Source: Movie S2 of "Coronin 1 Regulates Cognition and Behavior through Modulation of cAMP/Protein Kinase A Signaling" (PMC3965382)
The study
The authors ask what coronin 1, a WD repeat protein found in immune cells and nervous tissue, does in the brain and in cell signalling. For the signalling part they use Mel JuSo cells, a human melanoma line that lacks coronin 1, and compare them with the same cells made to express it.

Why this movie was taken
It shows the control condition, a Mel JuSo cell without coronin 1 and without latrunculin B. The cell carries ICUE3, an Epac1-based FRET reporter of cAMP. When cAMP binds, FRET falls and the CFP/YFP emission ratio rises. Colours give this ratio pixel by pixel on the printed 0 to 3 scale (blue low, through green, yellow and red, to white high). Isoproterenol, a beta-adrenergic agonist, is added at 25 s (5 µM in the movie caption; a related figure legend says 10 µM). Widefield imaging, 63× oil objective; single panel; printed clock 0 to 5 min; scale bar 20 µm.

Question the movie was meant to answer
Does the cAMP reporter ratio change in a cell without coronin 1 after isoproterenol, and if so when, where and by how much?

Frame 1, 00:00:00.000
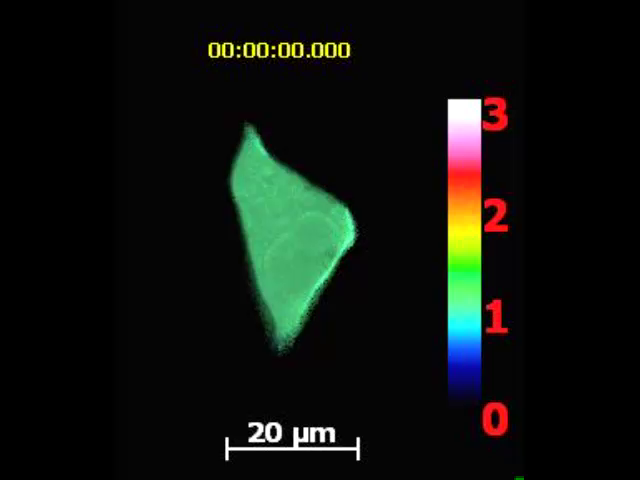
This melanoma cell is at rest, with its cAMP reporter at a low, even baseline before any agonist is given. Resting cAMP normally reflects a balance between adenylyl cyclases, which make it from ATP, and phosphodiesterases, which break it down. When isoproterenol binds beta-adrenergic receptors at the surface, they activate Gs, which stimulates the cyclases at the plasma membrane; cAMP then diffuses inward to PKA and Epac. ICUE3 borrows Epac1's cAMP-binding part, so binding opens the sensor, lowers FRET and raises the CFP/YFP ratio.

The experiment will ask how far this pathway works without coronin 1, which this line lacks; the cell is the baseline against which coronin 1-expressing cells are compared.

For now the ratio sits close to 1.0 on the bar (about 1.15 against the printed numerals, which sit slightly low) throughout the spread, angular cell, with no cAMP hot spot at its tips. The large oval nucleus reads the same as the cytoplasm, though widefield light from cytoplasm above and below it contributes. The rim around the nucleus and the strip along one margin are places where the sensor fluoresces more brightly, not where its ratio is higher, so neither reports local cAMP. One frame cannot show whether the baseline is stable; the remaining 25 s before isoproterenol will test that.

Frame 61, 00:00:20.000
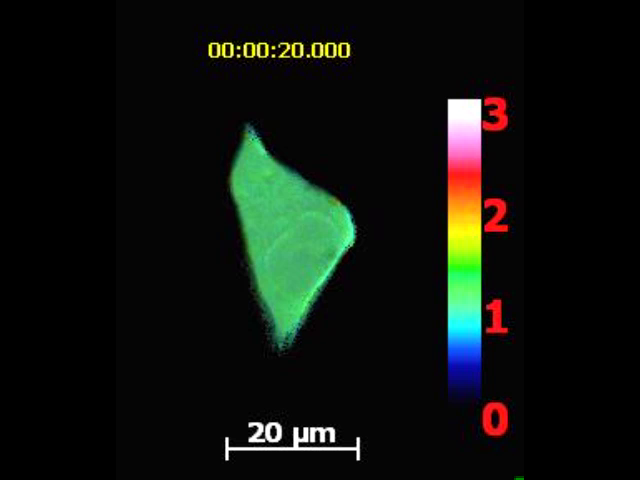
The cell holds its cAMP at rest for about 16 s and then begins to move off baseline. The ICUE3 ratio stays within about 0.01 of 1.0 everywhere until then, as expected while cyclases and phosphodiesterases are in balance; from 16–18 s it turns upward and reaches about 1.04 by 20 s. The tapering end beyond the nucleus leads, near 1.08, while the nuclear region is at 1.03.

This abrupt start is not what bleaching would give. YFP bleaching faster than CFP should raise the ratio from the first exposure, yet the first quarter minute is flat. The outline also holds still, so a focus shift is unlikely. A real cAMP rise is the simplest reading, and its start in a thin end, rich in membrane for its volume, would suit membrane cyclases.

The stated isoproterenol time is still 5 s away, so a beta-adrenergic response can be claimed only if the drug reached the cell earlier than stated. A spontaneous rise, or a disturbance as the drug was being prepared, is also possible. Scattered high and low values side by side at the thin margins come from weak signal and slight channel misalignment and are not convincing cAMP microdomains.

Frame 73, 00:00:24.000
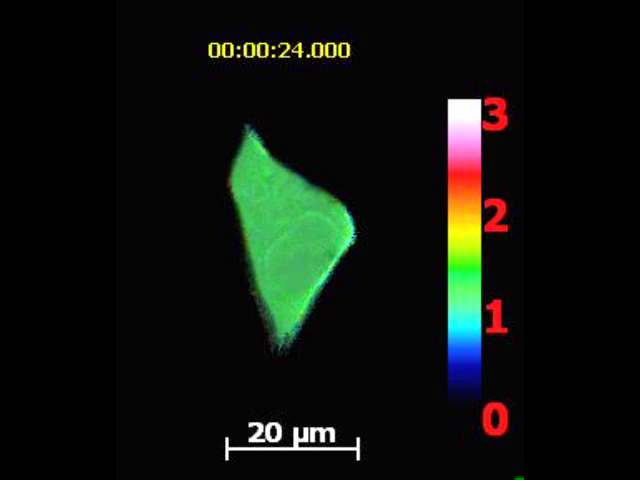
The cell's cAMP is now rising quickly, a second before isoproterenol is said to arrive. The mean ICUE3 ratio climbs from about 1.04 to 1.11 in 4 s, far faster than anything in the first 16 s. This has the shape of a response beginning, not of a drifting baseline.

The rise is ordered in space. The tapering end beyond the nucleus reaches about 1.17, the opposite arm 1.13, the central cytoplasm 1.11 and the nucleus 1.09. The nucleus passes each level about 3 s after that end but only about a second after the cytoplasm next to it. Such an order fits cyclases at the plasma membrane raising cAMP soonest where cytoplasm is thin, followed by diffusion into the thick centre, although thin regions are also more sensitive to background.

Uneven bleaching cannot readily explain a rise that switches on after a flat start. Most probably the drug reached this cell several seconds before the stated time; the frames do not show the addition, so a cAMP rise of another origin cannot be excluded. The fair pre-stimulus reference is the flat level of 1.0 held for the first 16 s, not the level reached now.

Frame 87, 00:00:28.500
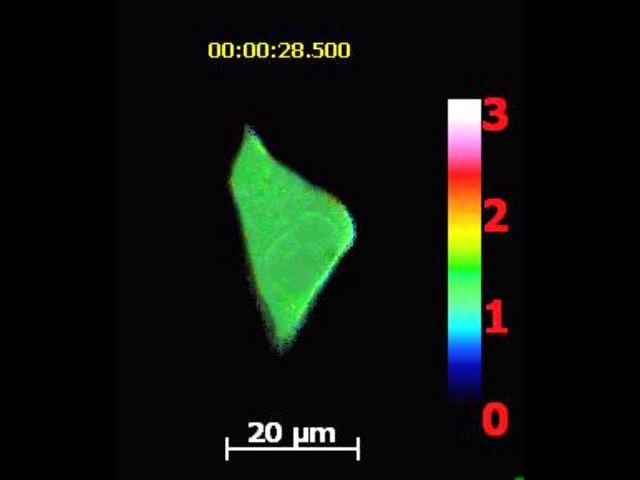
The cell's cAMP keeps climbing straight through the stated isoproterenol time. The mean ICUE3 ratio goes from about 1.11 to 1.18 by 28.5 s, at nearly the pace of the seconds before, and there is no second bend at 25 s. One continuous rise that began near 17 s therefore covers both sides of the nominal addition. The simplest account is that the stated time is late for this cell and that receptors, Gs and cyclase were already engaged; the shape would then be an ordinary beta-adrenergic onset, which in other cells takes seconds to tens of seconds.

The nucleus now catches up. It gains about 0.07, against about 0.04 in the tapering end that led, so the two narrow to roughly 1.17 and 1.20. A delay of a few seconds followed by convergence is what diffusion of a small molecule through cytoplasm and nuclear pores should produce, and it does not require a barrier around the nucleus.

No sharp front crosses the cell; the outer cytoplasm leads the interior only slightly, and the lead shrinks during this interval. That is compatible with membrane cyclases as the source, because cAMP can cross a cell this size in seconds.

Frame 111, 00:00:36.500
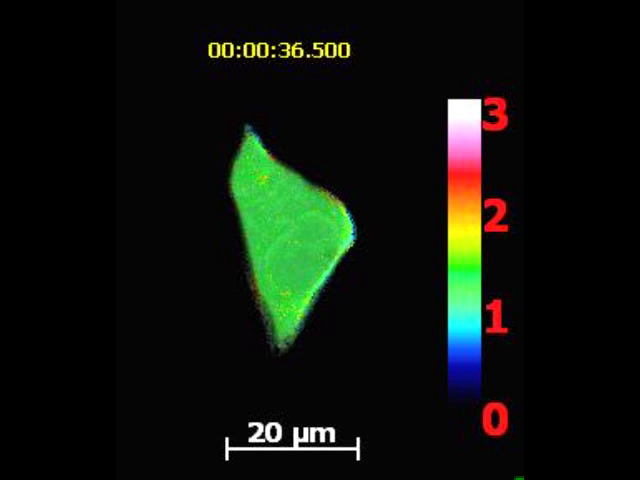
The cell's cAMP rise is slowing: its response has passed its steepest phase. The mean ICUE3 ratio moves from about 1.18 to 1.21 in 8 s, roughly a quarter to a third of the earlier pace. Phosphodiesterases may be catching up with synthesis, or receptor and cyclase drive may already be fading. Sensor saturation is an unlikely reason, because the coronin 1-expressing cell filmed in the same way (Movie S1) passes 1.4 by this clock time and is still climbing steeply.

The tapering ends start to separate from the rest. From about 32.5 s, clusters of pixels above 1.4 recur in the cytoplasm of one arm and in the end beyond the nucleus, whose averages reach about 1.23 and 1.26, while the nucleus is at 1.20 with hardly any such pixels. The pattern matches the one already faintly present as the rise began, so it is not simple noise.

It could mark higher cAMP where membrane is plentiful for the volume, but cAMP's fast diffusion makes such a difference hard to hold without nearby phosphodiesterases. Background light, which weighs more in thin cytoplasm, or autofluorescent organelles could equally skew the ratio.

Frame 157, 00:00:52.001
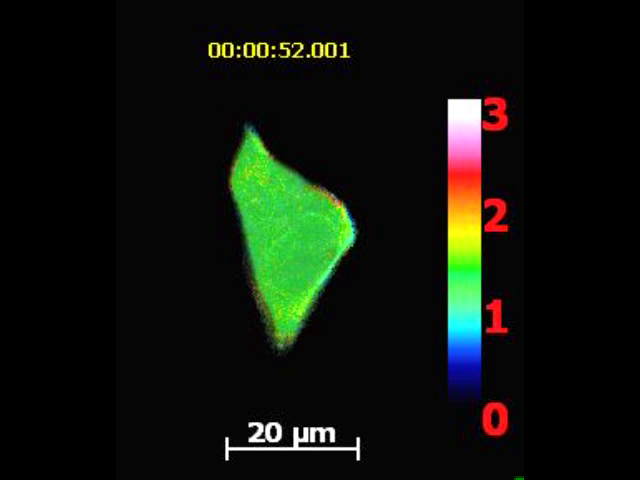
The cell's cAMP goes on rising, but at a much gentler pace. The mean ICUE3 ratio reaches about 1.25 at 52 s, up from 1.21 over 15 s, several times slower than the climb around 20–28 s. A fast phase followed by a slow one is what an activated cyclase pool gives as phosphodiesterase breakdown grows with the cAMP present and approaches synthesis. It argues against steady bleaching, which would not start suddenly and then fade within half a minute.

The gain is uneven. The end beyond the nucleus averages about 1.34, the opposite arm 1.28 and the narrow cytoplasm beside the nucleus 1.30, whereas the nucleus and the central cytoplasm next to it are equal at about 1.24. The contrast is thus between thin ends and thick middle, and not between cytoplasm and nucleus. Thin parts have more membrane per volume, so membrane cyclases could raise cAMP there, though weaker signal there also makes the ratio noisier and more sensitive to background.

Individual spots flicker, but the zones they belong to keep their places, so pixel noise around a locally higher mean explains them. The cell keeps its shape, so gross movement is not driving the change.

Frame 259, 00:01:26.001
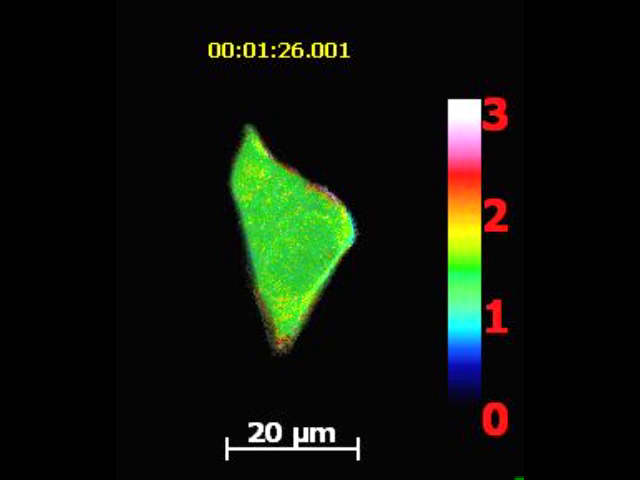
The cell is approaching a raised cAMP steady state a minute after the stated isoproterenol addition. The mean ICUE3 ratio edges from about 1.25 to 1.30 over 34 s, and each stretch of the interval adds less than the one before. The bulk of the increase over baseline was already made in the first 15–20 s after the rise began. This is a response that came early and is levelling off, rather than one still awaited.

It is a modest one within this experiment. At the same clock time the coronin 1-expressing cell of Movie S1 stands near 1.8, against 1.3 here. It is not negligible beside other cells: a related Epac1 sensor rises at most about 28% with isoproterenol in rat aortic smooth muscle cells (PMC3475707), though sensors and optics differ. Weaker coupling from receptor to Gs to cyclase, fewer receptors or stronger phosphodiesterases would all lower the ceiling; one cell of each kind cannot tell them apart.

The nucleus shares the rise, reaching about 1.28, level with the central cytoplasm. The tapering ends are higher, at about 1.34 and 1.42, as broad flickering zones that do not expand into a wave.

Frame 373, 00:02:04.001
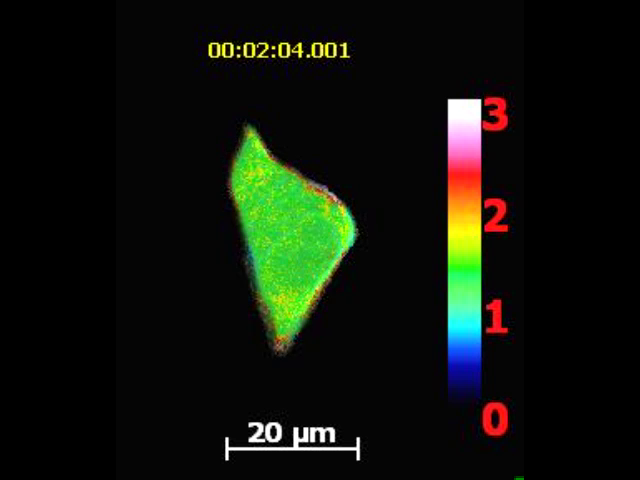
The cell has all but reached its cAMP plateau. Almost 100 s after the stated isoproterenol addition the mean ICUE3 ratio is about 1.33, only 0.02 above the level at 1:26, and its small dips and recoveries are no larger than the flicker. Cyclase output raised by the response is now nearly matched by phosphodiesterases, so cAMP sits at a higher balance point than at rest and is neither building further nor being cleared.

The nucleus stands out again as a smoother oval, at about 1.28 against 1.32 in the cytoplasm beside it. That small gap has opened since the first minute, when the two were equal. A faint line of higher ratio also begins to follow part of the nuclear edge.

The zones at the tapering ends, about 1.36 and 1.44, and beside the nucleus persist without spreading inward. Because cAMP should even out across this cell within seconds, such a lasting pattern more likely reflects thin cytoplasm, background or organelles than local cAMP pools, unless phosphodiesterases hold the centre lower. The levelling also shows that bleaching contributes little, since illumination continues unchanged while the ratio hardly moves.

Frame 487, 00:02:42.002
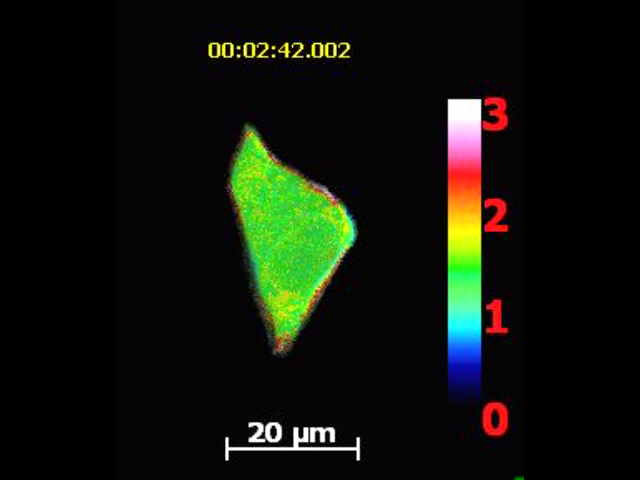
The cell holds the raised cAMP level steadily, 137 s after the stated isoproterenol addition. The mean ICUE3 ratio stays at about 1.33 throughout, the nuclear region remains slightly lower near 1.29, and the higher zones in the tapering ends and beside the nucleus stay in place.

In other cells beta-adrenergic cAMP can fall quickly: after a 15 s isoproterenol pulse in aortic smooth muscle cells it peaks in under a minute and then returns to baseline as phosphodiesterases clear it (PMC3475707). Here the agonist presumably remains in the bath, and there is no peak or decline, so receptor drive and breakdown appear balanced and any desensitisation is too slow or too small to show. The coronin 1-expressing cell of Movie S1 also holds a flat plateau at this time, but at about 1.83, so the two differ in height rather than in duration.

Epac1-based sensors bind cAMP with micromolar affinity, so membrane-confined changes could still escape detection. That this reading is far below the one in Movie S1 suggests that the sensor is not at its ceiling here, provided the two cells' sensors behave alike.

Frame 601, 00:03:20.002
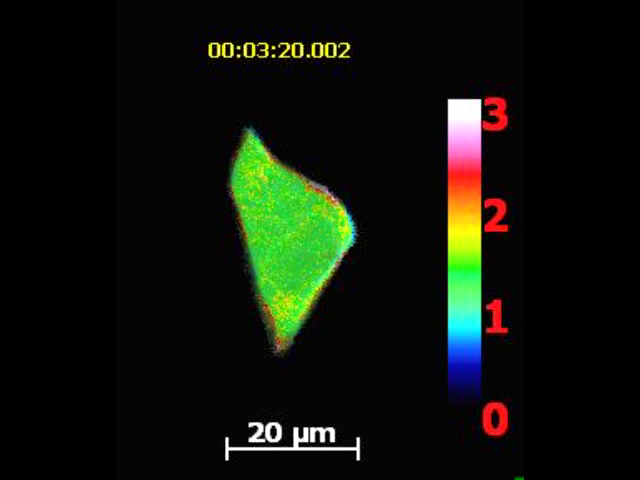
The cell stays on its cAMP plateau 175 s after the stated isoproterenol addition. The mean ICUE3 ratio remains about 1.33, the nuclear region is still slightly lower near 1.29, and the higher zones in both tapering ends and beside the nucleus flicker without growing or spreading.

A hidden slow fall in cAMP, masked by bleaching, is unlikely: the two would have to cancel closely for well over a minute, in nucleus and cytoplasm alike. A steady state, with synthesis matched by phosphodiesterases, is simpler. The level sits about 0.33 above the resting 1.0, so the balance is between synthesis and breakdown that have shifted from rest, although the frames cannot show whether both run faster or breakdown has slowed.

The cell keeps its spread shape. Only the tip of the arm farthest from the nucleus changes, its detectable edge drawing back by roughly half a micrometre. That may be slight retraction of a thin process or loss of its faint signal, and it has no counterpart in the ratio.

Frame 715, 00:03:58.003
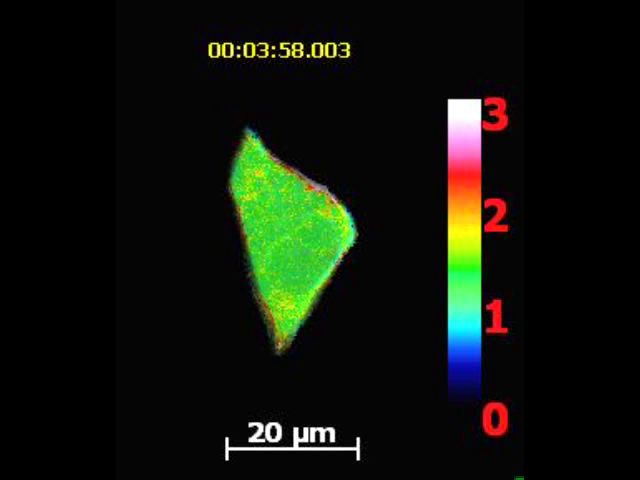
The cell's cAMP does not visibly change in this interval, and the plateau now extends to 213 s after the stated isoproterenol addition. The mean ICUE3 ratio stays near 1.33, and the higher zones in the tapering ends and beside the nucleus only flicker in place. The raised balance between cyclases and phosphodiesterases is therefore durable, with no late second wave and no return toward rest.

The nuclear region remains slightly lower, at about 1.28, against 1.32 in the cytoplasm beside it. Slow cAMP entry cannot explain this, because cAMP is small enough to pass nuclear pores freely and minutes on a plateau should erase a simple delay. A different sensor environment there could give a lasting offset, and phosphodiesterases in or around the nucleus could also maintain one.

A line of higher ratio follows the nuclear edge that faces the main cytoplasm. It looks intermittent from frame to frame but is present throughout the interval, about 0.05 above its surroundings. A fixed structure such as the nuclear envelope and the membranes beside it explains this better than a cAMP pool, which should disperse quickly; slight misalignment of the two channels over a bright rim could also produce it.

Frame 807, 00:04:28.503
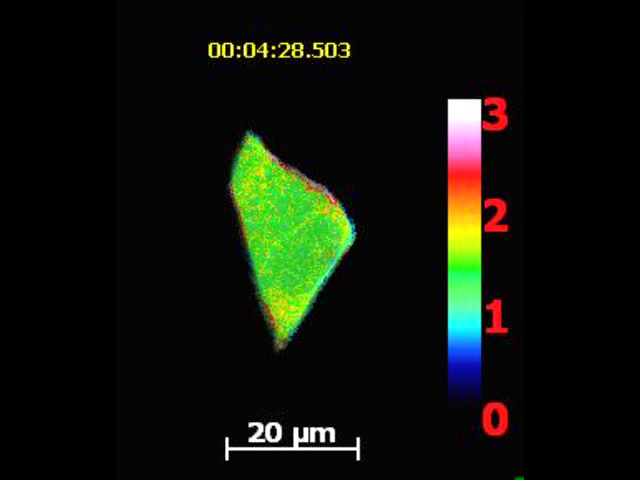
The cell holds its cAMP plateau until about 267 s on the clock, with the mean ICUE3 ratio near 1.33. Then, within about a second, it steps to about 1.35, as values above 1.4 become denser in both tapering ends and speckle the nuclear region too.

This is unlikely to be a delayed beta-adrenergic response. Nucleus and cytoplasm change together, with none of the delay between thin ends and nucleus that marked the first rise. The cell's outline draws in on every side at the same moment, shrinking its visible area by about 2%, and the ratio along the margin beside the nucleus falls abruptly. A small change of focus would do all of this at once. A slight real contraction of the cell could too, but neither requires new cAMP.

A real, small cAMP rise, from a dip in phosphodiesterase activity for example, would be expected to develop over seconds and independently of the outline. The nucleus stays slightly below the cytoplasm, so the long-standing offset survives.

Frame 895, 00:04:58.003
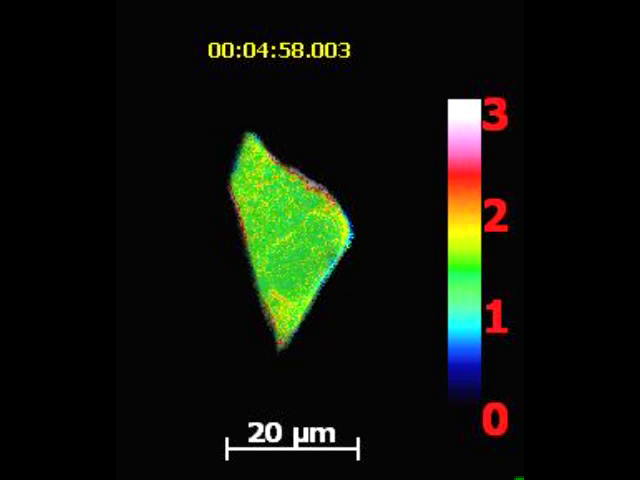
The cell ends close to the cAMP plateau it reached some two to three minutes ago, 273 s after the stated isoproterenol addition. The step that began at the end of the last interval finishes within about another second, and the mean ICUE3 ratio then stays at about 1.38. The outline settles at its smaller size at the same time, and nothing grows or spreads afterwards. A lasting shift in focus or cell position therefore explains the extra 0.05 better than fresh cyclase activity.

The line along the nuclear edge persists, which again suits a fixed structure, such as the nuclear envelope or organelles beside it, better than a cAMP pool.

Over five minutes the ratio has made one main move: flat at 1.0 for 16 s, a steep rise between about 17 and 30 s, then a slow approach to about 1.33. It has the form of a beta-adrenergic response, though it starts some 8 s before the stated addition. The coronin 1-expressing cell of Movie S1 rises about 0.83, so the response here is about 40% as high. Weaker receptor-to-Gs-to-cyclase output, or stronger phosphodiesterases, would fit. Linking this to missing coronin 1 needs many matched cells; forskolin would show this sensor's full range.

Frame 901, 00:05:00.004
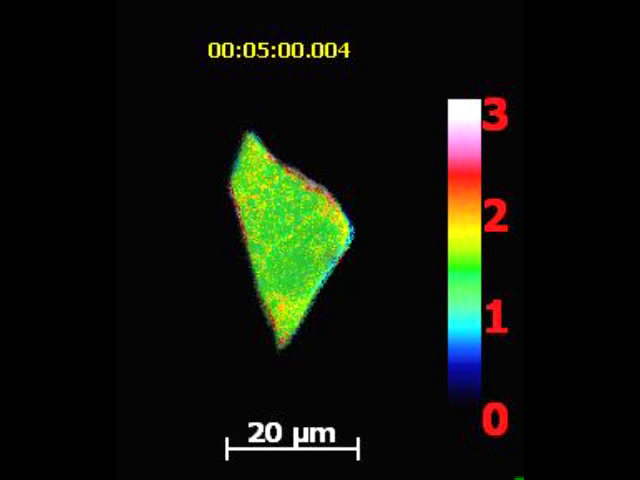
The cell's cAMP signalling does not visibly change in these last two seconds, so the recording ends at the level held since the late step, 275 s after the stated isoproterenol addition. The mean ICUE3 ratio stays around 1.38–1.40 and the nucleus remains slightly lower, near 1.35. Clusters of higher values look a little denser in both tapering ends in the final frame, but the difference is no larger than the flicker between neighbouring frames. It is also too brief to suggest renewed cyclase activity.

The line along the nuclear edge seems to break up in single frames, but on average it is as strong as before. Pixel noise over a fixed structure, such as the nuclear envelope, is enough to make it come and go by eye, so it needs no local cAMP pulse. The cell thus finishes with its reporter still raised and no sign of return to rest.

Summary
In beta-adrenergic signalling, isoproterenol-bound receptors activate Gs, which drives adenylyl cyclases at the plasma membrane; phosphodiesterases remove the cAMP. ICUE3 reports cAMP binding as a rising CFP/YFP ratio. This coronin 1-lacking melanoma cell held a flat, even ratio of 1.0 for about 16 s (about 1.15 against the printed numerals, which sit slightly low beside the bar). The ratio then turned upward at 17–18 s, before the stated drug addition at 25 s. It passed 1.11 at 24 s and 1.18 at 28.5 s, slowed to 1.25 at 52 s and 1.30 at 1:26, and levelled at about 1.33 from 2:04 to 4:26. Thin tapering ends led and the nucleus followed by about 3 s; no sharp inward wave was seen. A further step of about 0.05 near 4:28 came with an abrupt inward shift of the whole outline and is probably a focus change. The simplest reading is a real but modest cAMP response that settled into a new balance of synthesis and breakdown. A flat start, sudden onset and flat plateau make bleaching a minor contributor.

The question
Yes, the ratio changes: by about 0.33, cell-wide, with half the rise complete by about 28 s (compare 0:00, 0:20, 0:28.5, 0:52 and 2:04). The ends gain most, about 0.36 and 0.44, and the nucleus least, about 0.29. Extreme values along the edge are unreliable because signal is weak and channels may be misaligned. The onset precedes the stated addition by about 8 s, with no second bend at 25 s. Probably the drug reached this cell early, but the movie does not show the addition and there is no vehicle control, so isoproterenol as the cause is likely, not proven. In the coronin 1-expressing cell of Movie S1 the ratio rises from 1.0 to 1.83, starting at about 25 s. The control's response is thus about 40% as large: reduced, not absent. One cell of each kind cannot show that missing coronin 1 is the reason.

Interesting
1. The two cells differ in height more than in early timing. Half the rise takes about 10–12 s from onset in each, but this cell creeps over its last fifth, reaching 90% at about 1:25 against 0:56 in Movie S1. Similar receptor engagement with weaker cyclase output or stronger phosphodiesterases would fit. Confidence: moderate in the pattern, low in cause. Test with many cells, a marked addition time, forskolin and phosphodiesterase inhibitors.

2. The thin ends lead and stay higher, while the nucleus matches the adjacent cytoplasm until about 1:00 and then sits about 0.04 below it. More membrane per volume could explain the lead; lasting differences could reflect phosphodiesterases, background or organelles. A line of slightly higher ratio along the nuclear edge also develops and persists. Confidence: moderate in the pattern, low in a cAMP origin. Test with a cAMP-insensitive mutant sensor, targeted sensors and confocal imaging.

3. One tip, that of the arm farthest from the nucleus, draws back by about 0.9 µm; the opposite tip hardly changes. About half of this occurs between 2:42 and 3:20, and much of the rest with the step near 4:28. Retraction, focus or fading of a dim edge are all possible. Confidence: low. Test with a membrane marker and focus lock.

